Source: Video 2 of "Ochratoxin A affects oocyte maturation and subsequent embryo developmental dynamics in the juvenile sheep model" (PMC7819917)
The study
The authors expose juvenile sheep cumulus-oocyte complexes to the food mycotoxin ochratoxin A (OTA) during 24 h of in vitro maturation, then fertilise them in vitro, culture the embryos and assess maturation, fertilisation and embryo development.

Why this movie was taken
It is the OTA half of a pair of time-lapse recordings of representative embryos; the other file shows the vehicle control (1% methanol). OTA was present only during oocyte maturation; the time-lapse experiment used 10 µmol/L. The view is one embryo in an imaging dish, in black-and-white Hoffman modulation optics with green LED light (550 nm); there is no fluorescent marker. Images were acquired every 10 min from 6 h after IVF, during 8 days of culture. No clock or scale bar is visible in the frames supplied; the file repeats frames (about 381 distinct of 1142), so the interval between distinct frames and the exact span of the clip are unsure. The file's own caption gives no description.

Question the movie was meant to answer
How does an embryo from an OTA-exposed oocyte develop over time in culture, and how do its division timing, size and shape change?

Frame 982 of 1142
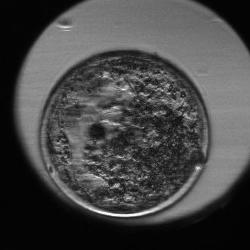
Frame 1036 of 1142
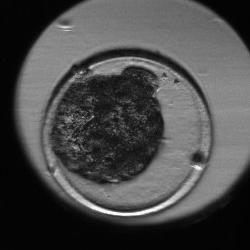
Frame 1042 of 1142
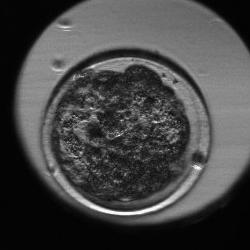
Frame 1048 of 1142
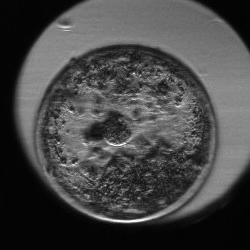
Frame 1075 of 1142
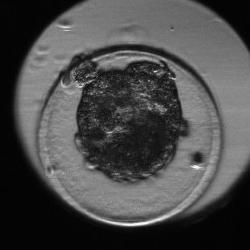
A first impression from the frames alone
The coat ratchets wider: most of its stretch is not recovered when pressure is lost. The collapses give a built-in test of the unloaded zona. By eye, its outer diameter relative to frame 1 is about 1.18 times in collapsed frame 1036, 1.28 in 1075 and 1.33 in 1108, while each collapse gives back only about 5-8%. The notes stress elasticity, but the larger part of the widening seems permanent. Repeated inflation may cause creep or strain softening of the glycoprotein mesh, perhaps helped by embryo proteases. Each cycle could thus prepare hatching. Partial contact at the tether and slow recovery limit the reading.

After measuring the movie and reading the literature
Embryo's coat stays stretched after the embryo collapses
In one swelling sheep embryo, after 7 of 8 sudden deflations the surrounding coat kept more than half of its stretch, ending up to about a third wider than at the start, whereas the coat of a less swollen control embryo recovered most of its stretch.

The limits come first. This is one embryo; no slack period lasts much beyond 80-100 minutes, so 'permanent' cannot be tested; and the movie does not separate how far the coat was stretched from how long it was loaded.

Within those limits the observation holds. The blastocyst inflates, presses on its zona, then abruptly deflates and leaves it slack. I tracked the zona's outer edge through eight releases. Slack diameter relative to the start runs 1.05, 1.13, 1.18, 1.20, 1.19, 1.29, 1.34, 1.36, while each release gives back only 4-8% of the current diameter. In 7 of 8 releases more than half the stretch remains; in the first, slightly less than half. A limp shell flattening cannot explain it, because the embryo still inside is about twice as tall as such a shell could be, if it is roughly round. At frames 1075 and 1107 a wide gap shows the coat is mostly unloaded.

The control limits the claim. Its zona, stretched only 2-9%, gave back most of the stretch in 3 of 3 releases. After the largest, up to 2.5-3% remained, although the embryo still touched the zona. At about 10% the treated embryo kept 4.7%. Together this looks like a set that grows with load, and nothing points to ochratoxin.

The interpretation is partly supported. Creep or softening of the mesh is the best explanation, about 65%, but is inferred. 'Each cycle adds' is not supported: 5 of 5 inflations beyond the previous maximum enlarged the slack coat, while 2 of 2 that stayed below it changed it by about 0.01 or less on matched rays. Memory of the largest stretch would explain this. So would time, since those two cycles lasted about one hour against 3.3-5 hours for the others timed.

Against true permanence, the slack coat keeps shrinking slowly, for example 1.311 to 1.288 in 80 minutes. Protease loosening was not tested; shrinkage while slack argues against it acting alone. Wall thickness readings conflict, and preparation for hatching is untested.

The source-paper passages and the figures opened report collapses but no zona measurement. The nearest paper opened, PMC7979617, finds hysteresis and inelastic weakening of the zona in compressed oocytes; thinning during expansion is also documented (PMC11595650). What remains new is a measurement of the slack coat through natural collapses. Ten searches of open papers cannot exclude older cinematography. It is a useful new case of a known material behaviour.

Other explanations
1) Slow but complete viscoelastic recovery, cut short by re-inflation: about 20%. For: slow recoil in each long slack spell. Against: only 0.007-0.023 in about an hour against residuals of 0.19-0.36.
2) Protease or other time-dependent loosening as main cause: about 10%. Against: the slack coat shrinks and did not grow between collapses 4 and 5. For: time and stretch rise together, and blebs lie outside the upper-left zona from about frame 1055. A contributory role is open.
3) Flattening of a limp shell: under 3%. At constant area and 1.29 times width the shell would be about 59 px high, yet the embryo inside is about 121 px across (assumes the embryo is roughly round).
4) Focus or tracking artefact: under 3% for the main trend; several edge types agree.
5) Embryo still propping the zona open: possible in the first collapses and in the control; unlikely at frames 1075 and 1107, where the gap is wide.
6) OTA effect: no evidence. The control shows a similar small residual at the only comparable stretch (8-9% against 10%), but one embryo each cannot decide.

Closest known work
Nearest: PMC7979617 (opened, passages): oocyte compression and indentation; zona hysteresis, slow network relaxation and 'inelastic weakening'. Same material behaviour; differs in being external compression held 300 s. What is left as new: slack zona size measured through natural blastocyst collapses over about 30 h.
PMC7961360 (opened, passages): equine zona visco-hyperelastic by AFM; no residual-stretch test in what I read.
PMC11595650 (opened, passages): human blastocyst pressure thins the zona during expansion; no post-collapse zona size in what I read.
PMC12985992 (opened, passages): zona thinning rate and hatching; no collapse test in what I read.
PMC12652338 (opened, passages): review of zona remodelling and hatching.
PMC9007056 (search hit only): ovine time-lapse.
From memory, unchecked: older cow blastocyst cinematography and mouse blastocyst pressure studies may describe zonae that stay enlarged; ten searches did not surface them.

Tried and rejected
My earlier statement that the control offers no release from a larger stretch was wrong: its left tracks failed at frames 993-1001, and re-measurement found a release from 1.083-1.089 to 1.025-1.030 (one ray also failed at frame 1003). First tracking runs jumped onto the embryo edge and were replaced.
Peak stretch versus time under load: tested, not separable.
Wall volume: side line spacing is about 12 px at baseline and 10-11.5 px when collapsed, whereas conserved volume predicts about 6.6 px at 1.28 (by hand); the bottom rim instead narrows strongly. Conflicting, so no conclusion.
The 'about 381 distinct frames' note was not borne out: no sampled consecutive pair is identical.
Whether the blebs outside the zona mark a breach was not resolved.

